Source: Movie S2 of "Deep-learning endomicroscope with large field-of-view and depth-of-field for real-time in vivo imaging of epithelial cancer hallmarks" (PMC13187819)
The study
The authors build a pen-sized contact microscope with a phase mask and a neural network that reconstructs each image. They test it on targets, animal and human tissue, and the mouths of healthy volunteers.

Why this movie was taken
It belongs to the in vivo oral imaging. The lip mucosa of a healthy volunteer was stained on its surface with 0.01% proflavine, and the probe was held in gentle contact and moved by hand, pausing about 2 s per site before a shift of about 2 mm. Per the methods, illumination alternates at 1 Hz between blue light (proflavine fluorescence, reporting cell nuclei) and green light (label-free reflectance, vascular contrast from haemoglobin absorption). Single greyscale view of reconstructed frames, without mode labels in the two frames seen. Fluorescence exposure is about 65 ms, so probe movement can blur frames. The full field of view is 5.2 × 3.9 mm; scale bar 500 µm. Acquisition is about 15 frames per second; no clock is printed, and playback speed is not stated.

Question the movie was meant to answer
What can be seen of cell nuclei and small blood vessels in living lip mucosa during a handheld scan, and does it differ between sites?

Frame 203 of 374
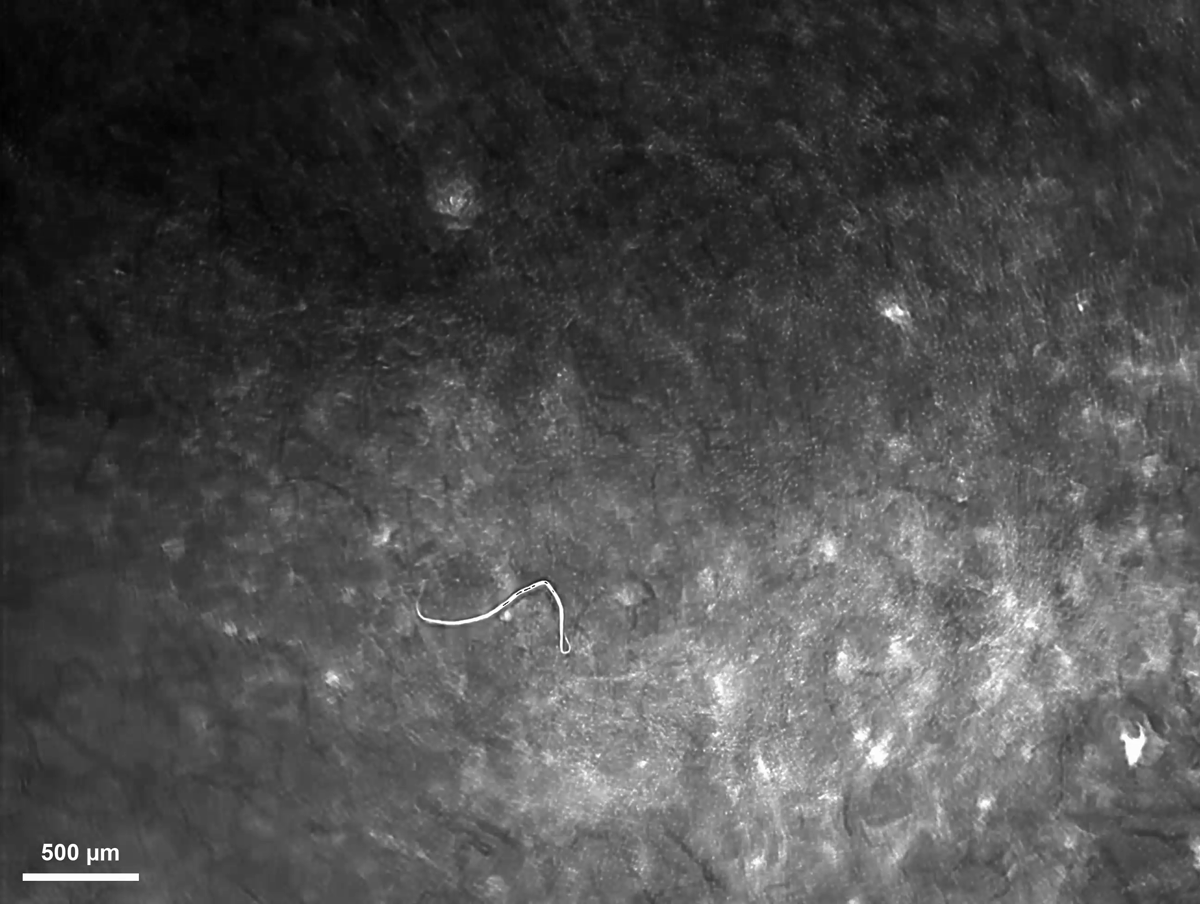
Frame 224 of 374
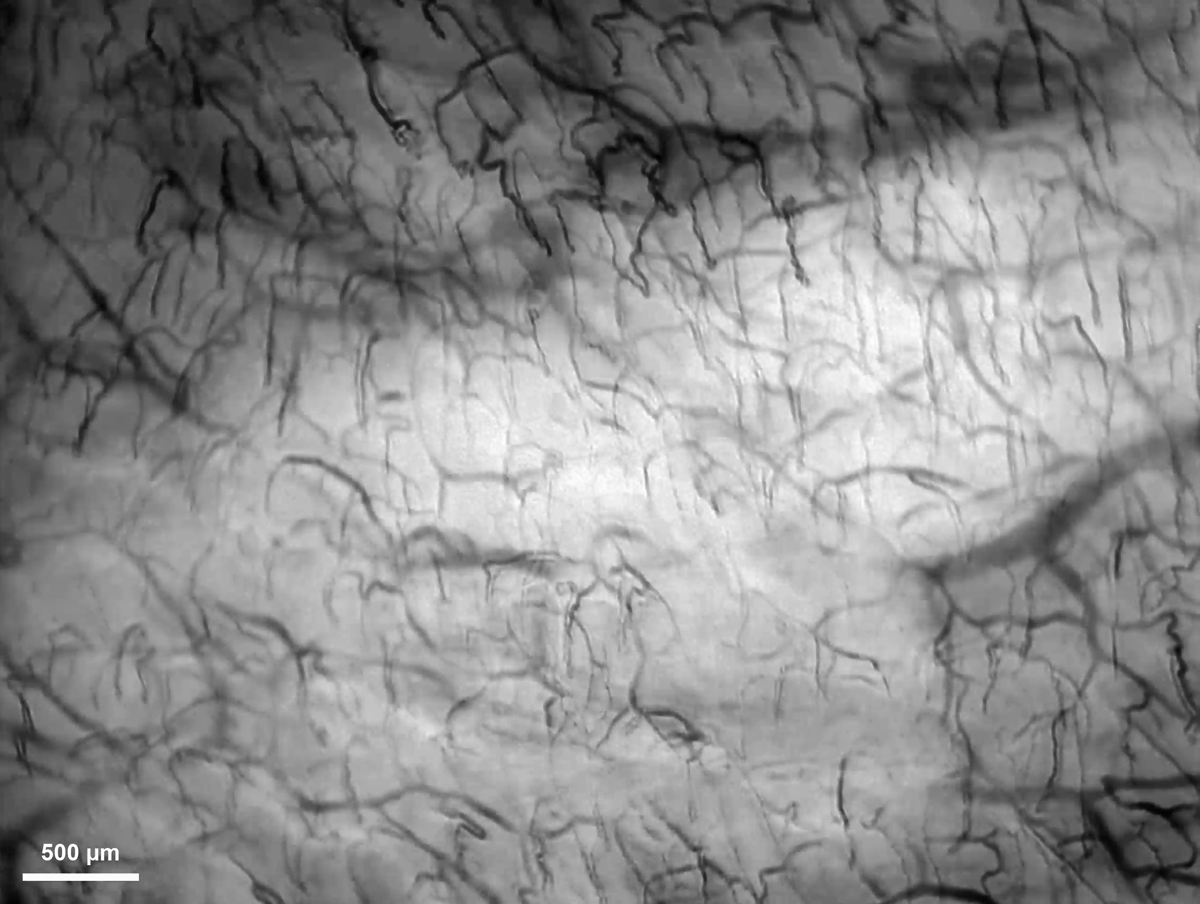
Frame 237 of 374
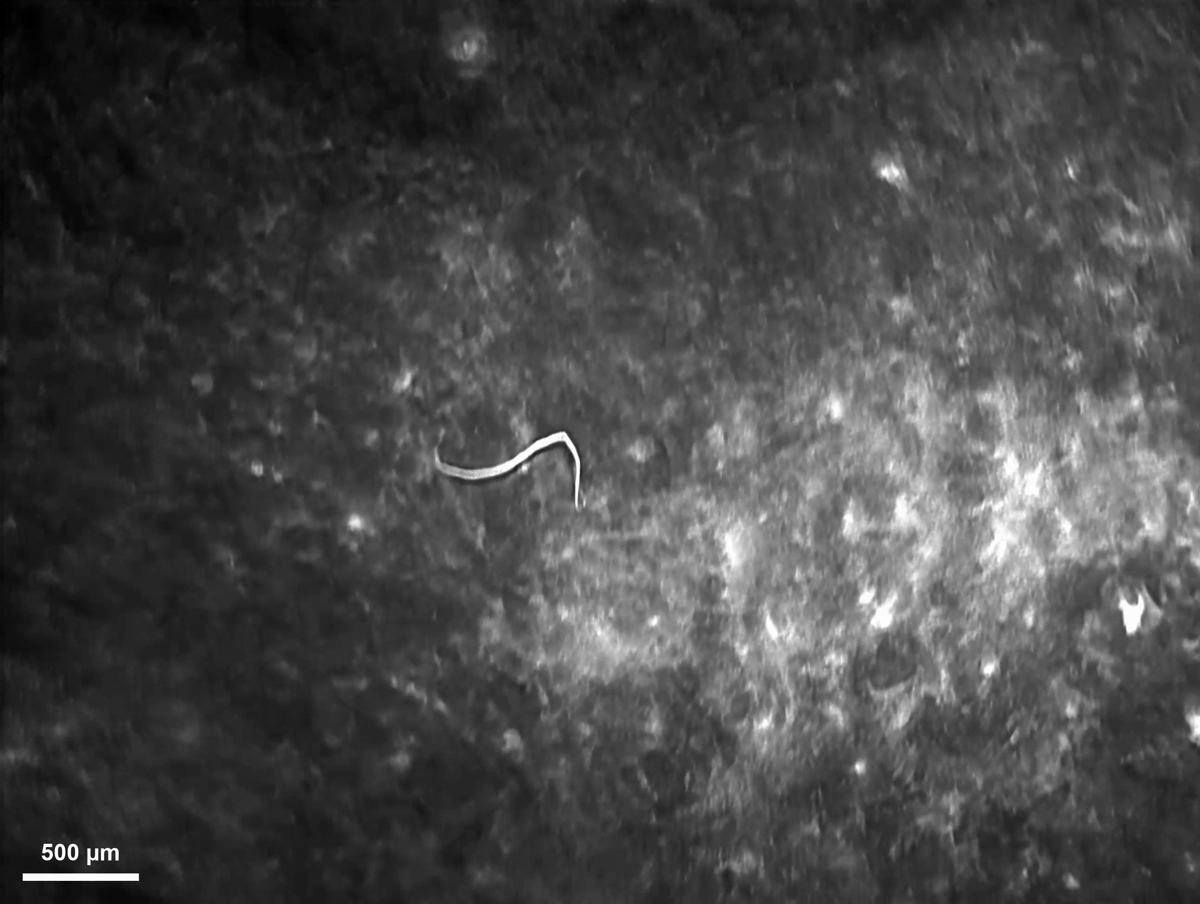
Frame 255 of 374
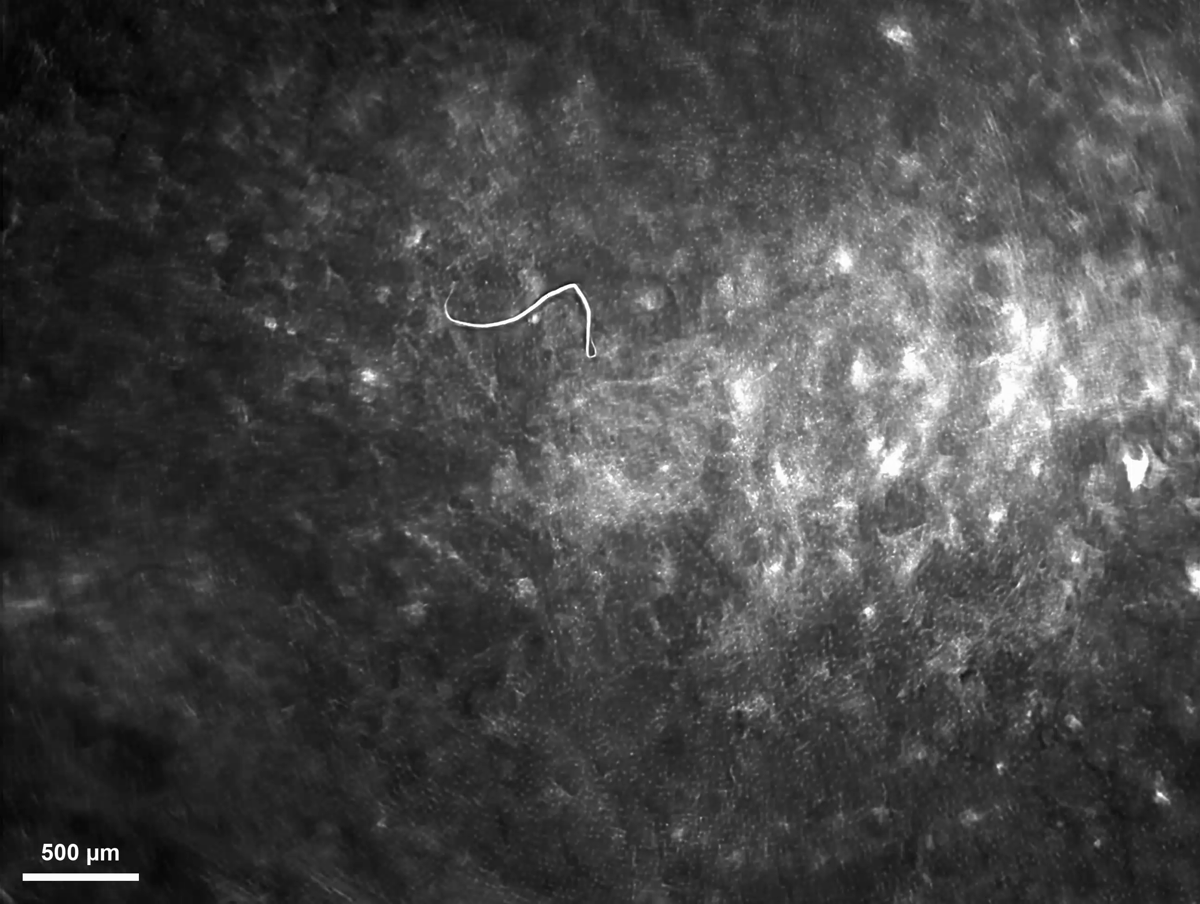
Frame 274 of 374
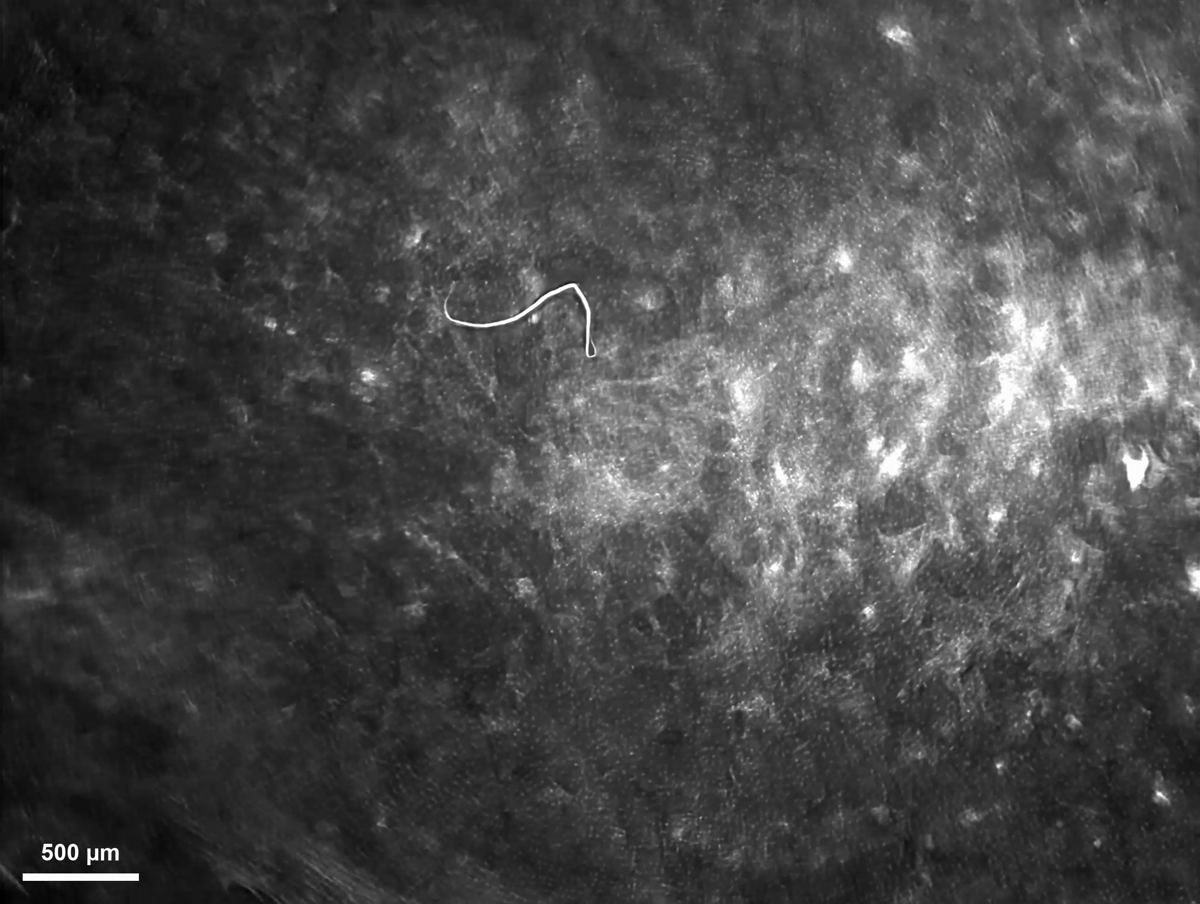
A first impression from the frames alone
The lamina propria keeps creeping beneath a surface epithelium that no longer moves. Frames: after the probe stops, nuclei and debris stay within about 3 µm over most of the field. The vessels slip about 10-40 µm, and vessel shadows drift under fixed nuclei in fluorescence. Established: oral lamina propria is loose and viscoelastic. Inference: the probe grips the surface and the connective tissue relaxes stored shear. The second rest also includes a change of slip direction, which a simple one-way recoil would not give. A routine handheld scan may thus contain a cell-resolved measure of layer-to-layer mechanical coupling.

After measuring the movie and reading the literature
Vessels can shift beneath a stationary lip surface
In some pauses of a handheld microscope on the lip, the surface cells stay fixed in view to within a few micrometres while the vessels below shift by tens of micrometres; what drives the shift was not tested, though a surface stuck to the window while hand or lip still moves fits best.

The lining of the lip is a thin epithelium on loose connective tissue carrying capillary loops and, below them, broader vessels. Dye marks the surface cells and green light shows the vessels, so the two can be followed separately while the probe rests. The cause of what follows is untested: force, probe position and pulse were not recorded and there is no rigid phantom.

The observation holds, though not in every pause. Where the surface stayed within 5 µm, the vessels shifted against it by more than 10 µm in 5 of 13 windows of the two lip movies; the other eight, at 4-8 µm, are no larger than differences seen in excised cervix. At the second rest surface nuclei stay within about 1 µm while the vessels move about 37 µm in the fitted centre and 80-100 µm at the lower left. A mismatch between the two kinds of image does not explain this: a surface hair seen in the vessel frames stays within a pixel in 18 of 18 frames. Vessel shadows move under fixed nuclei in 2 of 5 regions. Broad vessels move further than fine loops in 12 of 25 patches and less in one, as shear growing with depth would give, although depth was not measured. Part of the first rest could be a change of magnification; the second, strained along one axis, could not.

Creep alone should be fastest first and then die away. The first rest instead has its fastest swing some 30 frames after the stop; the second has a brief step, a plateau and a small reversal; the third is nearly still. When the probe leaves the second site the surface gives way as a front, the top slipping by 58 µm while the bottom stays within 2 µm. I therefore favour a surface held by the window while hand, lip or pulse moves the tissue beneath. Against this, the second rest is broadly one-way and slows to its plateau, and slowing stretches occur at the other sites, so creep remains possible.

The effect appears in the other lip movie and in one tongue window; a second tongue movie is unclear, and the cervix movie has no still window for a control.

The paper calls such pauses motion-free, while its supplement says pairs with minimal shift were picked by hand. Of its figures only Fig. 5 was opened; Fig. 1D and Fig. S1 were not. Sticking and partial slip are known in fingertips, and drift in sublingual microscopy. What is left is a new setting, and a caution: still nuclei do not guarantee still vessels.

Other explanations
1. Viscoelastic creep or relaxation as the main cause (about 20%; as a contributor about 45%). For: the slowing stretches at all three sites. Against: late swing at site 1, step and reversal at site 2, almost none at site 3 after the observed stop. No exponential fit was made.
2. Pulse, breathing or lip muscle as the sole drive (about 15%). For: fast swing at site 1. Not excluded; gaps between blocks prevent a rhythm test. It too would be shear under a held surface.
3. Parallax, tilt or magnification change as the whole effect (about 5%). For: site 1 strain is nearly isotropic (16.0 and 15.1e-3), so part of site 1 may be this. Against: site 2 is uniaxial (-12e-3 and -0.2e-3). No phantom; telecentricity not stated in the passages found.
4. Mode-dependent registration or codec freezing (<2%). Against: measured within one mode with a fixed hair in view; surface returns to the same place after each intervening block.

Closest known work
PMC12677895 (opened) is nearest: OCT of living fingertips during stick-to-slip. Same: skin sticks to a transparent plate and is dragged, and the authors suggest deeper tissue takes most of the shear. Different: finger skin, controlled plate, no vessels; the deep shear is proposed, not tracked.
PMC4191101 (opened): partial slip in fingertips starts at the contact edge and advances, often from one side. Same as the slip front; surface only.
PMC2915944 (opened): handheld sublingual microscopy drifts sideways, reduced by a suction ring. Same practical problem in mouth mucosa; surface and depth not separated.
PMC8169108 and PMC5935679: listing only.
Left as new: surface nuclei and vessels of living mouth mucosa tracked separately in one contact scan. Six searches on related wording gave no direct match in the openly licensed part searched.

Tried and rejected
Whole rest periods were first treated as still; blocks on arrival and departure contain probe movement and were set aside. Moving windows in S1 (differences 11-56 µm) were not used, because bracket and block span different times. Site 1 hair tracking failed in 4 of 18 frames and is not used for numbers. S5 as a non-living control was rejected for want of a still window. S4 was downgraded because part of its surface moved. No pulse analysis (8-9 frames per block) and no exponential fit were made. Times in seconds were avoided because playback rate is unstated. Still windows are judged at their ends, so a brief surface excursion inside a window is excluded only at site 2, by the hair.

